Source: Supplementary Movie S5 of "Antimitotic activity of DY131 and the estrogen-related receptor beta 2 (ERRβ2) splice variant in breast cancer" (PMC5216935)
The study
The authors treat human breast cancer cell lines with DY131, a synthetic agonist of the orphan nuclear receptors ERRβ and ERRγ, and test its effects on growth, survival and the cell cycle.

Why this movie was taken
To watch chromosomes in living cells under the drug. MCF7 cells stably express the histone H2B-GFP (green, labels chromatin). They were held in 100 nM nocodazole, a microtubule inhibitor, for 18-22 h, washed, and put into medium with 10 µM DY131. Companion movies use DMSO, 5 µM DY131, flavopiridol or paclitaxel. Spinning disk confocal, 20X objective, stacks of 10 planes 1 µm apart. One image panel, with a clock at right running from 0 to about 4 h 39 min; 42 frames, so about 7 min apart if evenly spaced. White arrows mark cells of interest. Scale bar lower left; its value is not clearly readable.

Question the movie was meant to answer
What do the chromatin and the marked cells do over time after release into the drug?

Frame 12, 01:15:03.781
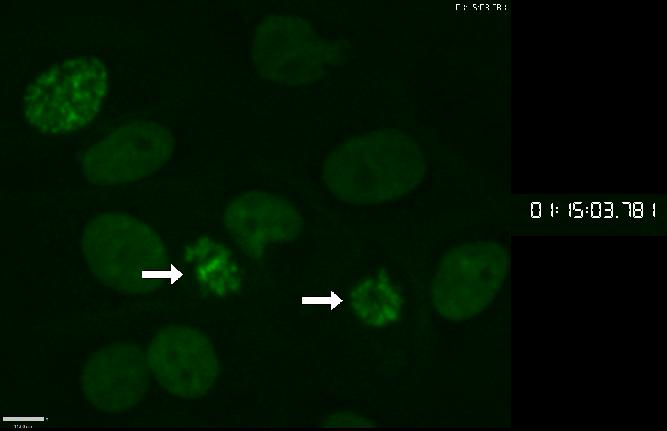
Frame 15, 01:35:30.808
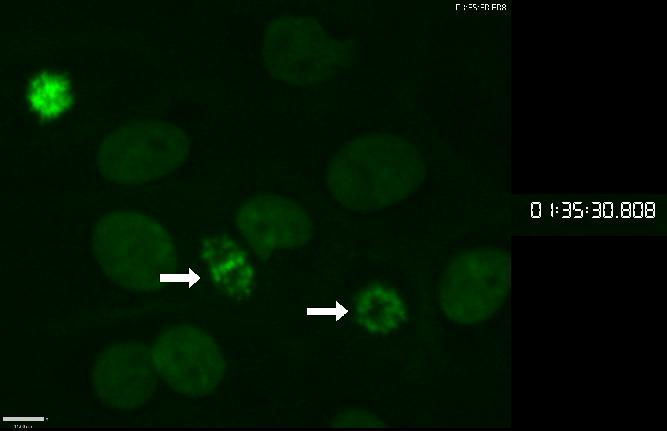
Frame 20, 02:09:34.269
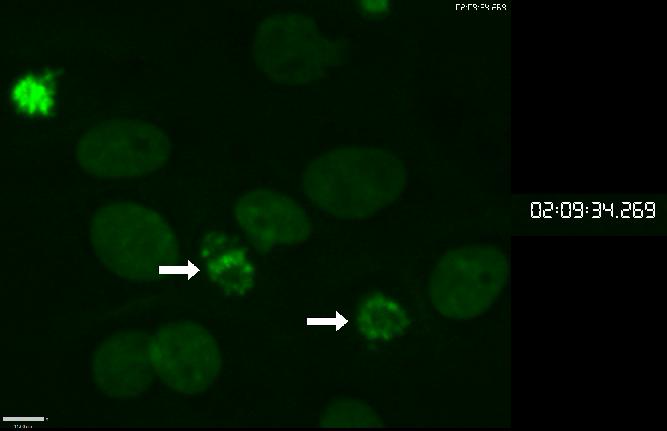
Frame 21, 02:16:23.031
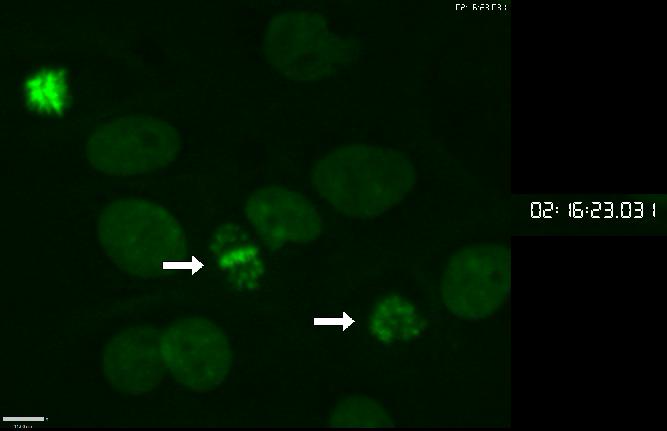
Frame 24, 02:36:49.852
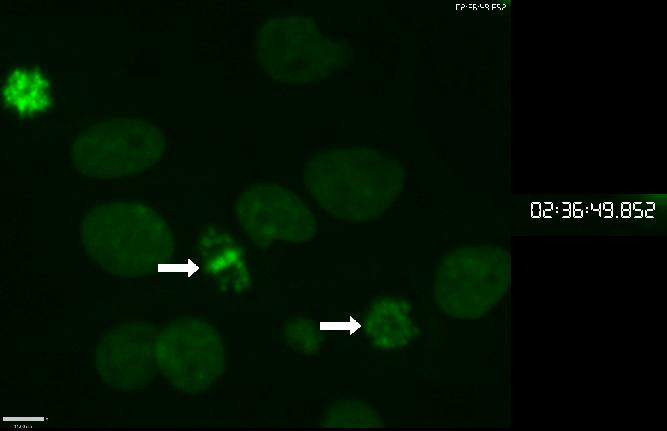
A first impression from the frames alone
A partial metaphase plate builds for hours, then disappears without anaphase. Seen: a band crosses the chromosome mass from about 00:48, sharpens and strengthens until about 04:12, shortens at 04:19 and is gone by 04:26. It never splits into two sets, and chromosomes remain on both sides throughout. Known: uncongressed chromosomes can keep the checkpoint on for hours, and long metaphase delays can end in cohesion fatigue, slippage or death. Inference: slow congression followed by a fairly abrupt loss suggests that a threshold failed, such as loss of bipolarity or detachment of a pole. The chromatin draws inward instead of scattering, which is not the expected look of cohesion fatigue. Rotation of the plate to face the viewer is the main alternative.

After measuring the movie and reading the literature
Partial metaphase plate lost, but cell later divides
One drug-treated cancer cell held only part of its chromosomes in a band for about two to three hours before the band lost its shape; the clip ends before the outcome is clear, but the paper's own figure shows this same cell later with its chromatin in two joined lobes, labelled anaphase/telophase.

The first reader saw a partial metaphase plate build for hours in the left arrowed cell and then vanish without anaphase.

The test that went against me comes first. A separation score run on every frame of this cell does not single out the last one (0.34, against up to 0.49 earlier), while the same score finds a DMSO anaphase at once (0.83, two equal masses). By eye frame 42 has two dense areas, and a line drawn between them has a dip, but I chose that line after looking. The clip alone does not show anaphase.

The building of the plate is real. A faint band crosses the chromosomes from about 00:48; by frame 21 it is narrow and bright and stays so to frame 38, with loose chromosomes on both sides. The abrupt change is real too: between frames 39 and 40 the bar widens and its direction jumps from 20 to 152 degrees. It is not gone at 04:26; a broader curved bar persists through frame 41.

The ending comes from the paper. Figure 8A, bottom row, shows this field and this cell; the panel labelled anaphase/telophase has two dim, joined lobes seen in no movie frame, hence later. The clock is illegible and the match is by eye. So this cell, 1 of 1, left mitosis with its chromatin in two lobes. Whether they are two daughters or one lobed nucleus is untested.

Counts elsewhere: 2 of 4 arrowed DY131 cells form a partial bar that later loses shape. The second, at 5 µM, bends to a V, collapses and splits into three or more masses. The other two do not: one never forms a bar and has not divided, one goes from a clump to two masses. Two of two arrowed DMSO cells divide cleanly from a plate. In the file posted twice as flavopiridol and paclitaxel (identical), one unarrowed cell loses its bar into a ring and stays in mitosis, so plate loss without prompt division does happen.

Best reading: slow congression, a plate that turns or breaks up, then exit with misaligned chromosomes. A multipolar or changing spindle is an inference at even odds; no poles are labelled and leftover nocodazole is possible. Plates that switch polarity before anaphase are known (PMC2289843). The paper reports the delay, disorganised plates and eventual division of 65% of cells at 10 µM. As posed, 'without anaphase' is contradicted by the authors' panel; what remains is small and ordinary.

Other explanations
(a) Rotation or tilt alone explains frames 39-42, about 0.2. For: angle change; in the unarrowed upper-left cell a bar is bright in 37-39, not evident in 42, bright again in the later Fig. 8A panel. Against: outlying chromosomes draw in at the same time. (b) Plate breakdown by loss of bipolarity or polarity change, with exit later, about 0.3; this keeps part of the first reader's inference. For: frame 42 fails the separation test; a bar-to-ring cell in s002/s003. Against: Fig. 8A shows this cell did exit, and the 5 µM cell split within about three frames of losing its bar. (c) Cohesion fatigue, about 0.05. For: long delay. Against: chromatin draws in, does not scatter; no chromatid-level resolution to test it. (d) Slippage or failed division giving a lobed nucleus, about 0.25 as the manner of exit. For: lobes joined in Fig. 8A; authors say 10 µM daughters often fail to separate completely. Against: the authors' label anaphase/telophase. (e) Leftover nocodazole effect rather than DY131: cannot be excluded. The 1 DMSO cell in mitosis at time zero was already plate-like and divided by frames 8-9.

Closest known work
Nearest: PMC2289843 (opened): H2B-GFP multipolar mitoses with prolonged metaphase, plates switching polarity several times before anaphase, and exit with unaligned chromosomes; same kind of sequence; differs in cell line (HEK293), no drug; its authors warn of rotation in z. PMC5216935 (opened; source): same cell, delay, misaligned chromosomes, later exit. PMC8657032 (opened): TH588 or low-dose nocodazole, arrest or division with uncongressed chromosomes; different drug, continuous exposure. PMC3149067 (opened): long delay ending in scattering, anaphase or continued arrest; multipolar anaphases after monastrol washout; differs in scattering. PMC10035514 (opened): misaligned chromosomes at anaphase common in breast cancer lines. PMC2719800 (not opened, abstract): multipolar spindle coalescence. Left as new: only that a partial plate loses its shape before exit in 2 DY131 cells, which is not a new kind of event.

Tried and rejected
Separation test on all frames with a DMSO positive control: works on the control, does not flag frame 42, so my earlier claim that the clip itself shows the split is withdrawn to 'suggestive by eye'. Line profile at frame 42: dip real but line chosen after the fact. Whole-nucleus area and intensity: mask loses faint chromosomes. Clock on Fig. 8A: illegible, so lateness rests on chromatin shape. s002 and s003 as two controls: identical. Automatic registration of Fig. 8A to the movie: not possible, image not in the sandbox.

